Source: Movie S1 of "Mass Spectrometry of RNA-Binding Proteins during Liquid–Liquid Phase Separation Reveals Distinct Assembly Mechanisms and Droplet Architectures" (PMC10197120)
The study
The authors work with purified human RNA-binding proteins (FUS, TDP-43 and hCPEB3), each fused to NT*, an engineered spider silk domain used to keep aggregation-prone proteins soluble. They change the solution pH, look at the samples by bright-field microscopy and analyse the same samples by native mass spectrometry, to study liquid-liquid phase separation.

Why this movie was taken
Most of the study uses salt-free water/ammonia solutions. This movie shows full-length NT*-FUS in a salt buffer instead (20 mM Tris, 500 mM NaCl, pH 6), for comparison. The paper lists it as bright-field microscopy of droplets of NT*-FUS. There are no cells and no fluorescent marker; grey levels are transmitted-light contrast. It is a single panel. Scale bar 50 µm. No clock is printed, and the frame interval and total duration are not given in the text available. The text does not say what the large irregular structure at the upper left is.

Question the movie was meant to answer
What do NT*-FUS assemblies look like in this salt buffer, and how do they compare with those in the salt-free samples?

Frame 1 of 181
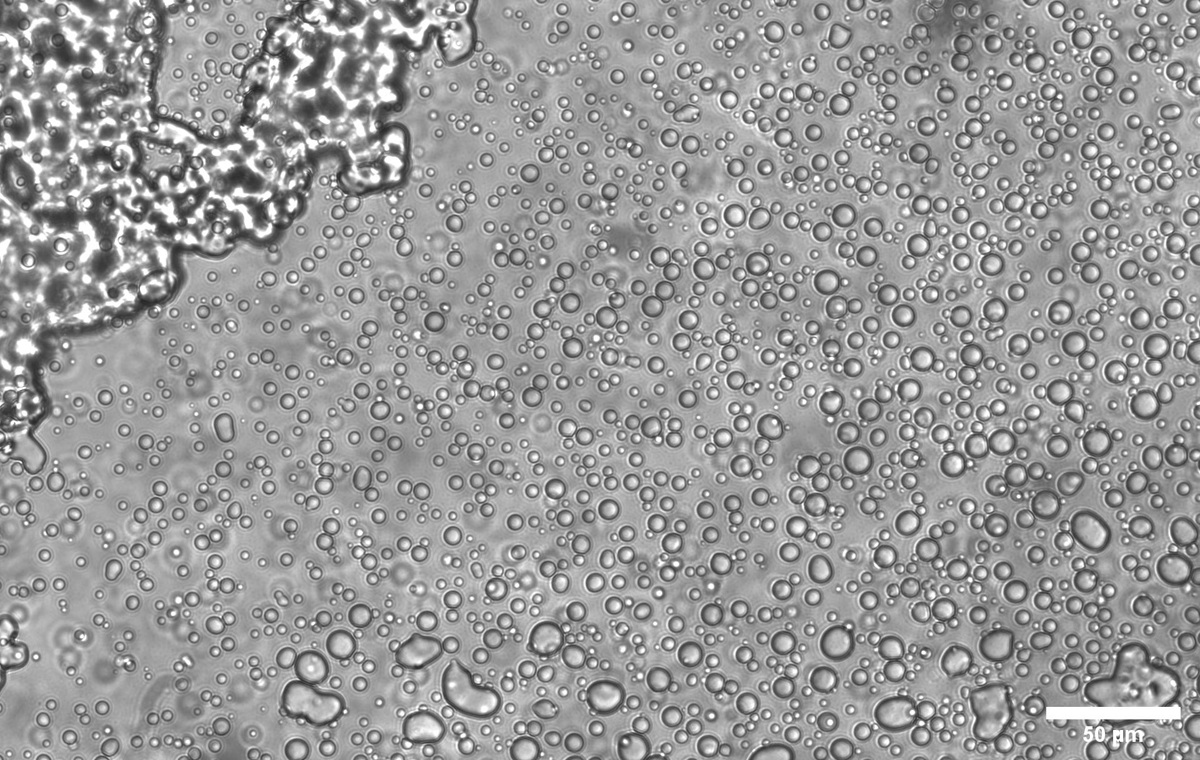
The protein has already separated into two phases: a dense, NT*-FUS-rich phase dispersed as droplets in a dilute solution, with refractive index alone giving the contrast. From other work, FUS condenses through many weak contacts, largely between tyrosines in its disordered N-terminal domain and arginines elsewhere in the chain [PMC5927716]. The NT* domain is there to keep the protein soluble until conditions favour assembly. The 500 mM salt should screen charge attractions, so aromatic and hydrophobic contacts probably carry more of the cohesion here. In another study, a few micromolar GFP-tagged FUS at pH 7.2 stayed mixed at this ionic strength and condensed only below about 0.125 M or above 1.5 M KCl [PMC7889641]. The lower pH, the tag or the protein concentration has therefore probably shifted the boundary. The movie tests what assemblies form in this buffer, and whether they behave as liquids.

Most droplets are round and about 3-7 µm across, as expected when surface tension shapes a fluid. A few round ones exceed 10 µm, and irregular bean-shaped, waisted and lobed bodies reach about 20-35 µm. These may be caught mid-fusion, pinned to the glass, or too viscous to round up quickly.

The large porous mass has a scalloped edge with smooth lobes, which could mean merged dense phase wetting a surface, or a gelled or aggregated network. Its identity is not given, and one still cannot separate these. Fusion, relaxation and movement in later frames will be the test.

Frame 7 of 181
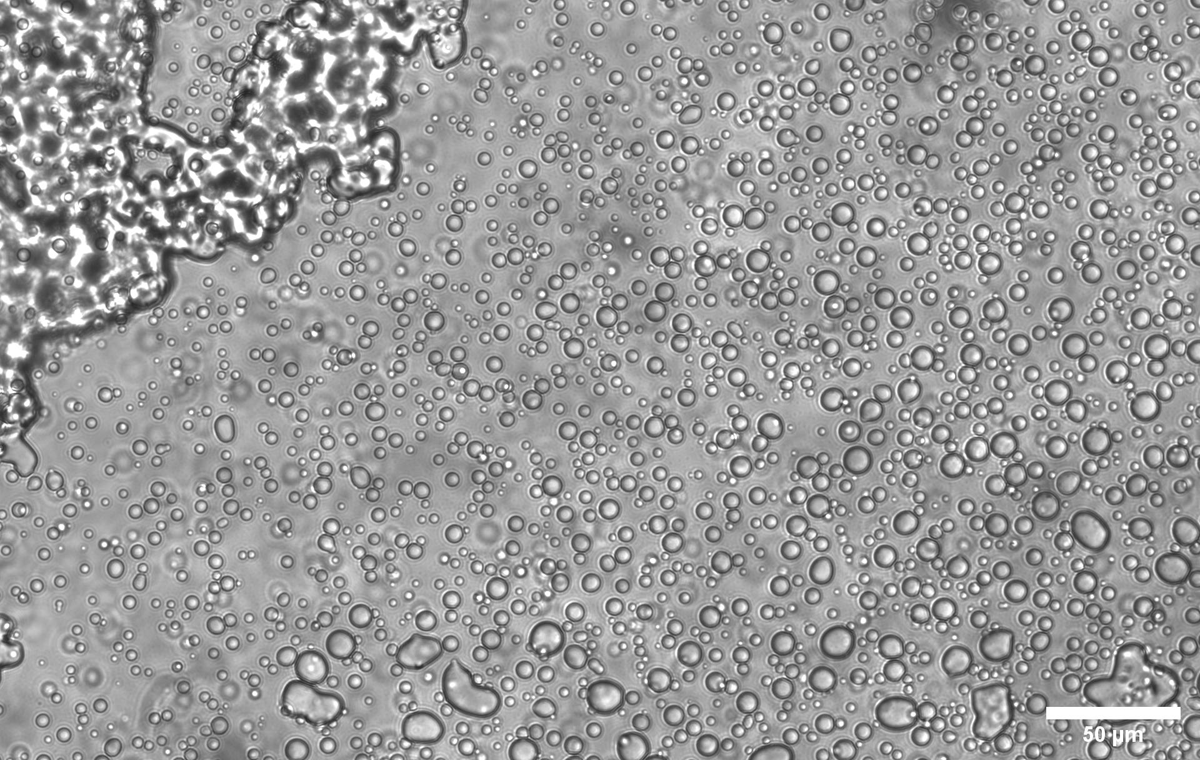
The porous mass drifts as one piece, moving nearly 4 µm away from the open droplet field while its scalloped outline and lobes keep their arrangement. The larger in-focus droplets hold their places, including some visible through the mass, so they probably rest on the glass while the mass slides in another plane. Slow flow in the chamber is a likely cause. The motion argues against dense phase firmly wetting the same surface as those droplets. Keeping its shape fits a cohesive gel or aggregate, but a very viscous liquid carried gently would look the same.

The droplets differ in how firmly they are held: nearly all those above 7 µm stay put, about half of the 4-5 µm ones do, and most smaller ones are displaced, as expected if some are still suspended or only loosely settled.

Fusion and rounding are already under way. In the middle of the field a droplet with a smaller neighbour at its edge becomes one smooth oval within a few frames, and a pointed, angular body above the block-shaped one rounds off. The much larger bean-shaped and lobed bodies do not visibly round over these few frames, so they are either slower or held by the glass.

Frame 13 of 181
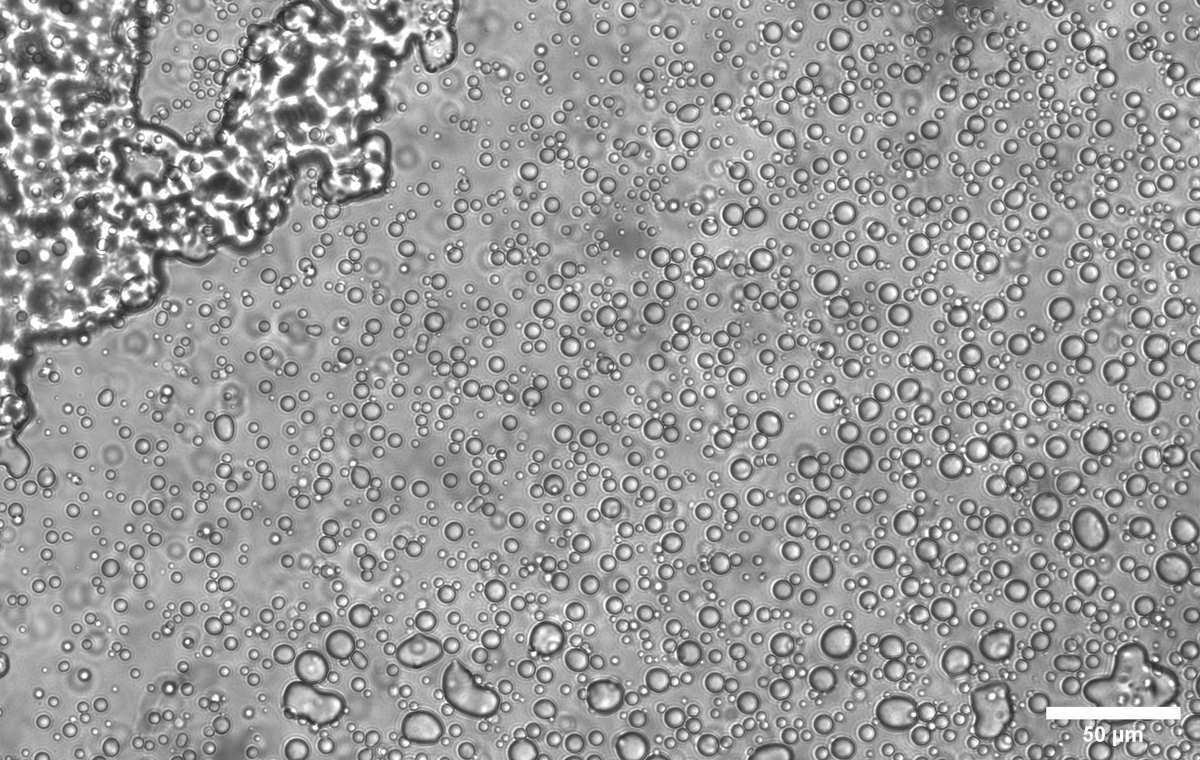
Two attached NT*-FUS droplets fuse from start to finish of the joining step, direct evidence that the dense phase is liquid. Beside the lobed body, a touching pair, each about 6-7 µm across, opens a neck, is waisted for three or four frames, and is a straight-sided capsule by the end of the interval. Curvature is sharpest at the neck, so surface tension fills it first, while rounding of the whole body is left for later. Closer to the porous mass, a droplet fuses with a small neighbour and an older capsule becomes a little plumper.

Other neighbours almost in contact stay separate, so proximity alone does not bring them to fuse; the film between them probably has to drain first. The bean-shaped and lobed bodies remain non-round, consistent with pinning or with slow relaxation of large bodies. Blurred droplets and small clusters continue to pass between and over the fixed ones, so part of the dense phase is still suspended.

The porous mass slides about another 3-4 µm away from the droplet field as one piece, and its hooked projection, enclosed gap and rounded lobes keep their arrangement. If it were low-viscosity dense phase, surface tension should shrink that long, convoluted edge, so a cohesive gel or aggregate, or a very viscous phase, still fits better. Without a frame interval, no viscosity can be derived.

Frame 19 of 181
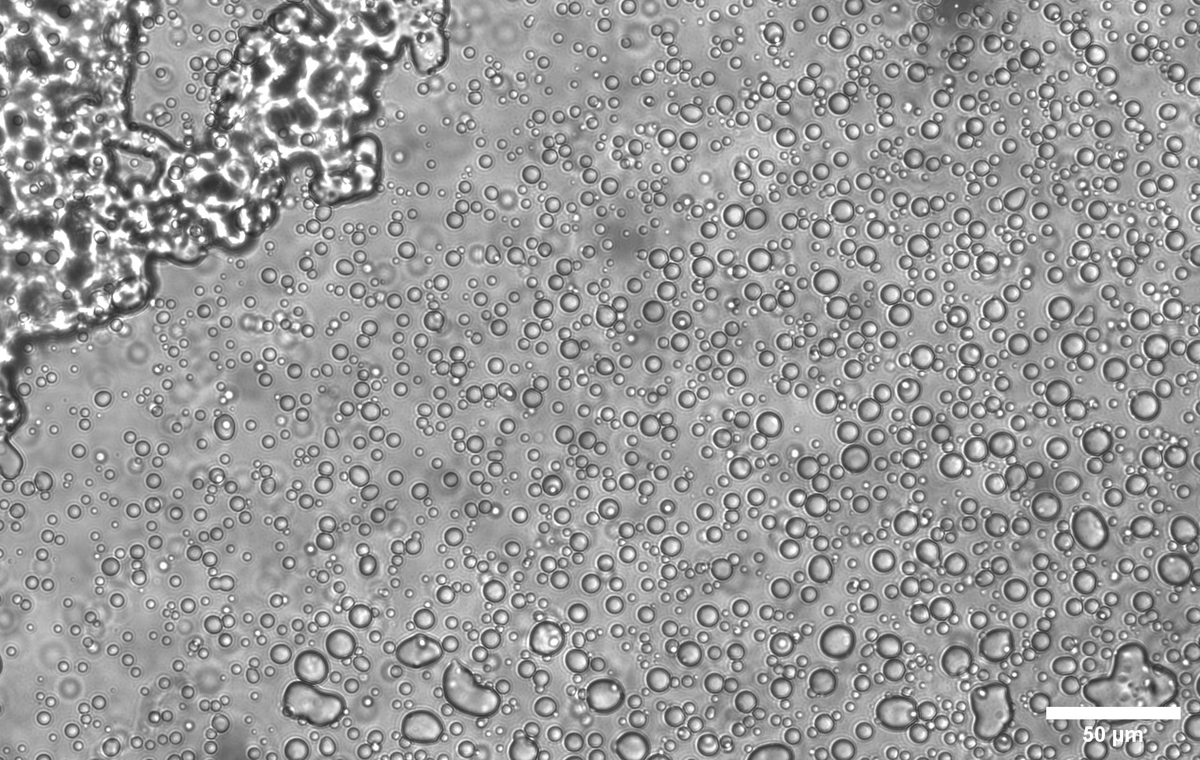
The fused pair beside the lobed body now rounds up: its straight-sided capsule shortens into a stout oval over the interval while staying in place. Neck filling took only a few frames, so rounding is the slower step, as expected for a viscous liquid once sharp curvature has gone. The oval beneath the porous mass also keeps getting plumper, and the small merged body near it smooths over, although a suspended droplet overlaps the oval.

Bright specks lie within the outlines of several large bodies. In the lobed body the brightest ones have kept the same places since the early frames, so they are probably droplets or pockets held in or on that body. Others shift from view to view and travel through open solution too, so they are more likely suspended droplets passing over.

The bean's concave side is slightly shallower than at the start, a first sign that this large body is relaxing; the lobed body keeps its notches. The porous mass slides another 3-4 µm or so away from the open field and keeps its lobes and hooked projection. Its enclosed gap now has a crisper border, probably because the mass is slightly tilting or changing focus rather than being remodelled.

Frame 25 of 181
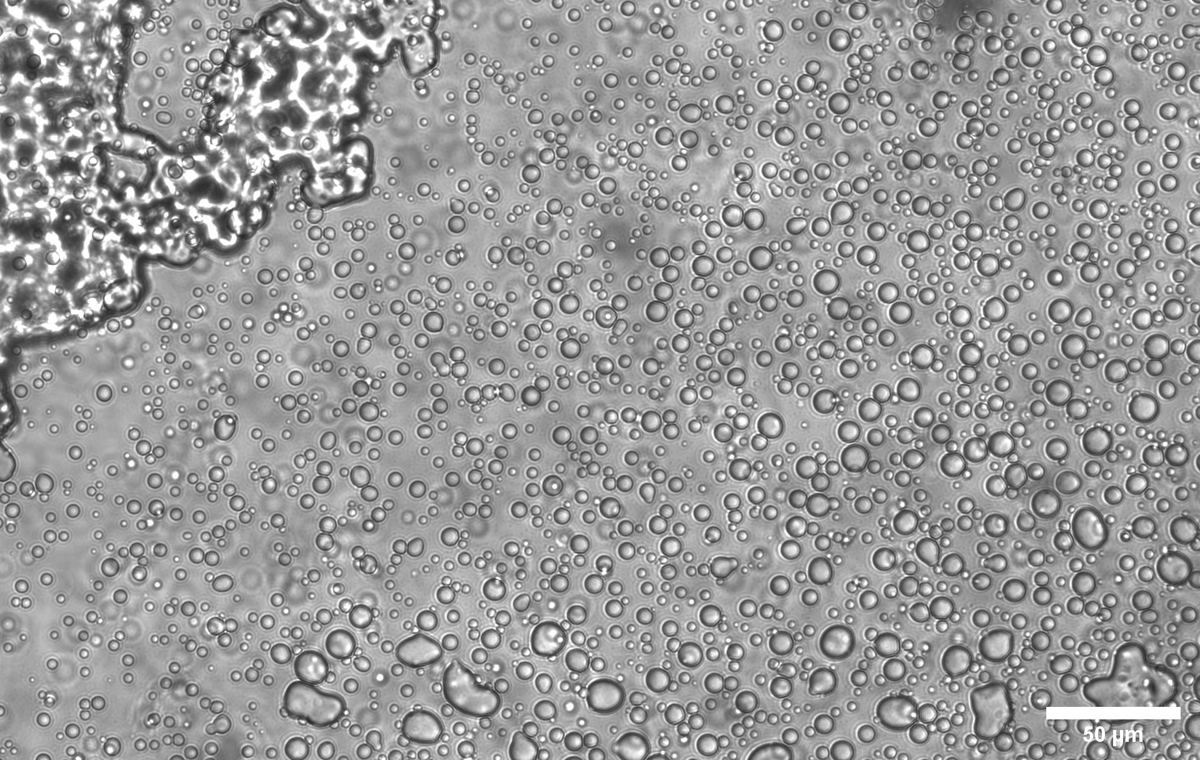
The small and mid-sized droplets keep behaving as a liquid. The capsule beside the lobed body, formed from two droplets some fifteen frames ago, is now a plump oval. Toward the far side of the open field, a three-cornered body becomes a teardrop, while a few previously round droplets have become teardrop-shaped or elongated. Suspended droplets touching down and merging with attached ones would explain these new shapes, although overlap in another plane could look similar. Fluid relaxation time rises with droplet size, so small bodies should round up sooner than the bean-shaped and lobed bodies, which change little over these few frames.

Some bright specks over the large bodies have gone, with no obvious change in the outlines. This favours small droplets drifting past, though absorption of such small volumes could go unnoticed. In the lobed body, however, the brightest specks and a dark patch beside them stay in place, so they belong to that body rather than to the passing droplets.

The porous mass slides about 3 µm further away from the open field, keeping its lobes and hook, as expected for a coherent body carried by flow.

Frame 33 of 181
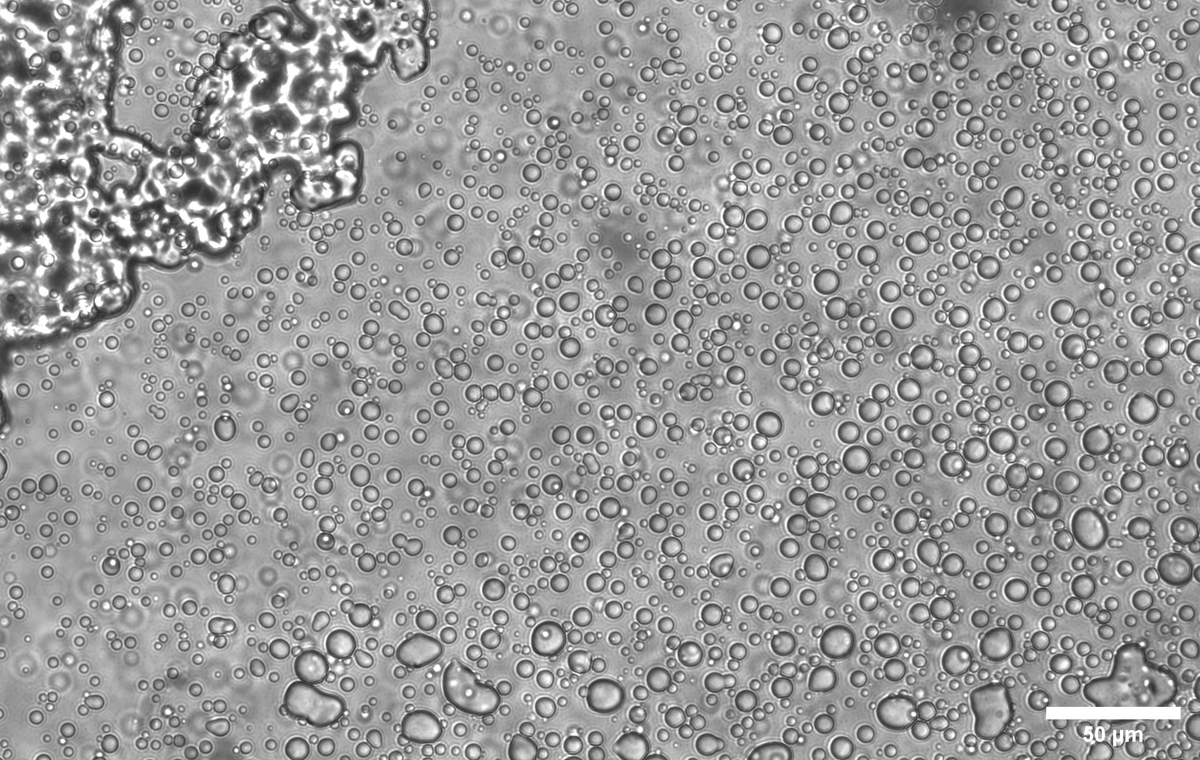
The small droplets continue to fuse and relax, so their dense phase is fluid. In the open solution beside the porous mass, closely spaced pairs give way to single capsule-shaped bodies, and one stays elongated for at least a couple of frames. Farther out, an oval and a teardrop from the last view now look rounder. Once the thin film between two droplets drains and they join, surface tension pulls them toward a sphere against the protein network's viscosity. Overlap with suspended droplets could mimic some cases.

The bean is relaxing too, only slowly: its concave side has filled by more than 1 µm since the start. Relaxation time rises roughly in proportion to size, so a body several times larger should be several times slower, and size may explain much of the bean's delay. The lobed body shows no clear rounding and the block-shaped body keeps its side notch, which leaves room for pinning to glass or stiffer, aged protein there.

The porous mass moves about 4 µm over a longer interval, so its drift is slowing slightly. It keeps its hook and lobes, still acting as a coherent body.

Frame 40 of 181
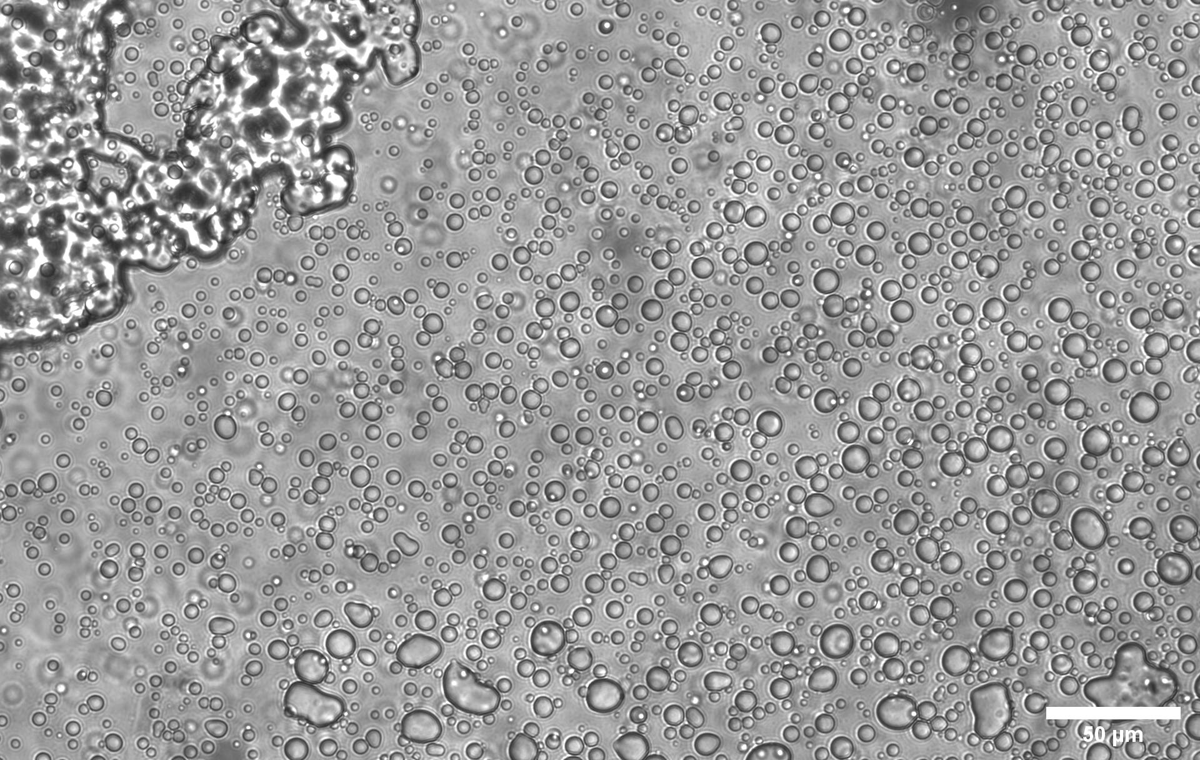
Coalescence now looks like a continuing process among the small NT*-FUS droplets. Below the porous mass, a droplet carries a small bead at its tip for several frames, then the bead is gone and one smooth oval remains. The bead probably merged rather than passed overhead, because it stayed in one place. A capsule near the hook has shortened toward round, while new capsules have appeared in the open solution and at the far side of the field, as expected if merging supplies elongated bodies that surface tension then relaxes. The ovals last for several frames, so rounding is not instantaneous; dense-phase viscosity or drag from glass contact could slow it.

Many near-touching neighbours still stay separate, so arriving suspended droplets may trigger many of the mergers. The large bodies creep in the same direction: the waisted and diamond-shaped bodies look slightly smoother and the bean's concave side is a little shallower again, while the lobed body keeps its outline. The porous mass slides 3-4 µm further without reshaping and takes no visible part in this fusion.

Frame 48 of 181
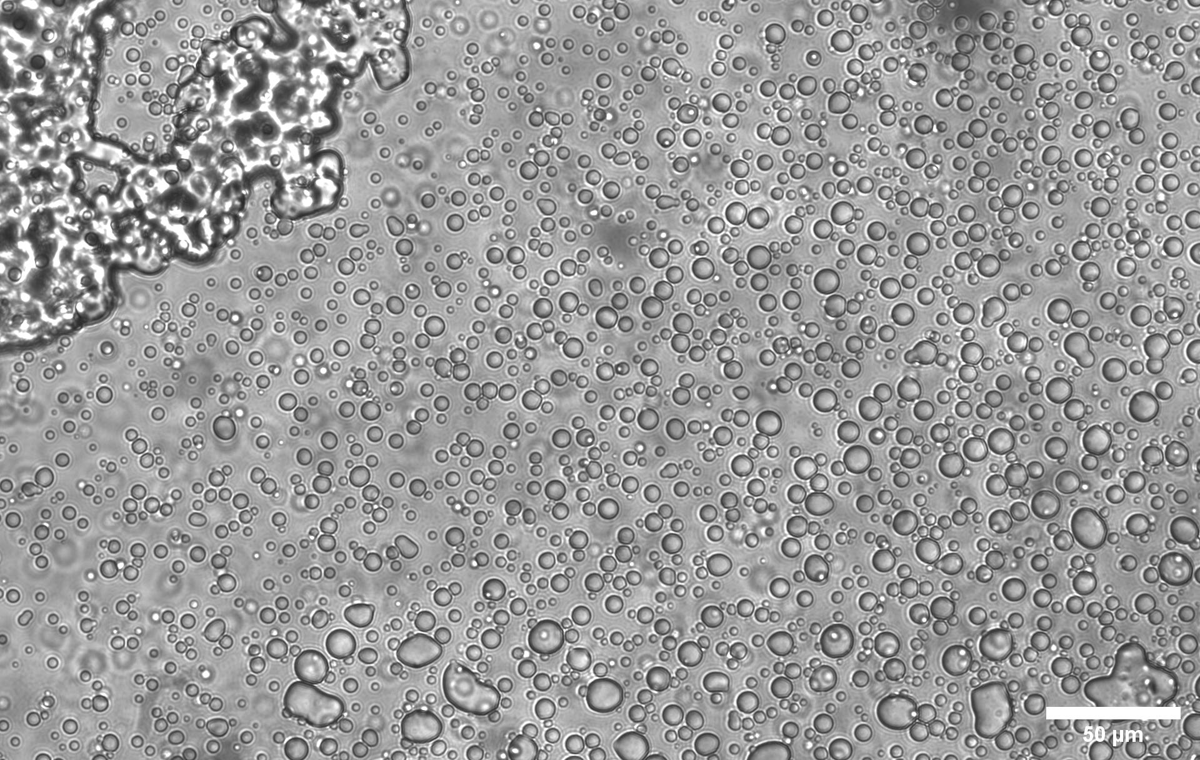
The attached NT*-FUS droplets keep coalescing, and several mergers now involve larger droplets of about 8-10 µm. Toward the far side of the open field, two neighbouring round droplets have become one pear-shaped body, and other droplets nearby have turned pear-shaped or lobed. A new capsule has also formed in the solution near the hook. Meanwhile, several bodies that were pointed or oval at the last view, including a teardrop in the lower part of the field, are now rounder. Joining followed by rounding over several frames is what a viscous but still fluid protein network would do under surface tension.

Among the large bodies, the bean's concave side has filled slightly further but its pointed end has not moved, so the tip may be held by the glass. The lobed body keeps its deep notches, so pinning or stiffer protein remains likely there.

The porous mass slides 3-4 µm further without reshaping, passing droplets that stay put beneath or above it.

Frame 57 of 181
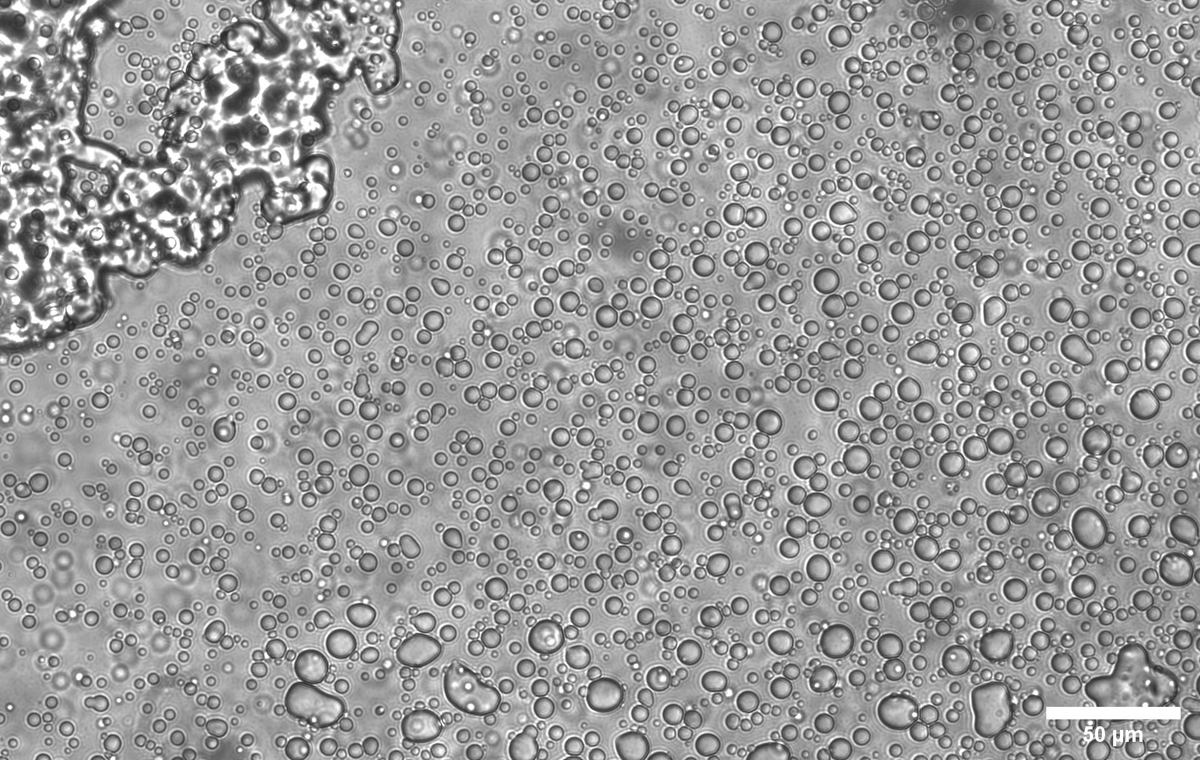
The NT*-FUS droplets keep fusing and relaxing, and here one merger can be followed from start to finish of the joining step. In the open solution below the hook, two touching droplets become one waisted body and stay dumbbell-like for several frames. The neck opens faster than the whole body rounds, as expected for a viscous liquid: curvature is sharpest at the neck, so surface tension pulls hardest there. Older ovals beside the hook have meanwhile become rounder.

Mid-sized bodies show the same sequence. Toward the far side of the field, a droplet with beads at its tip is now a smooth lemon shape, and a pear-shaped pair has lost most of its waist. An angular body near the large ones has also rounded, so pinning does not hold every irregular shape.

The bean and lobed bodies still keep their outlines, so stiffer protein or stronger glass contact remains plausible there. The porous mass drifts about 4 µm further, unreshaped.

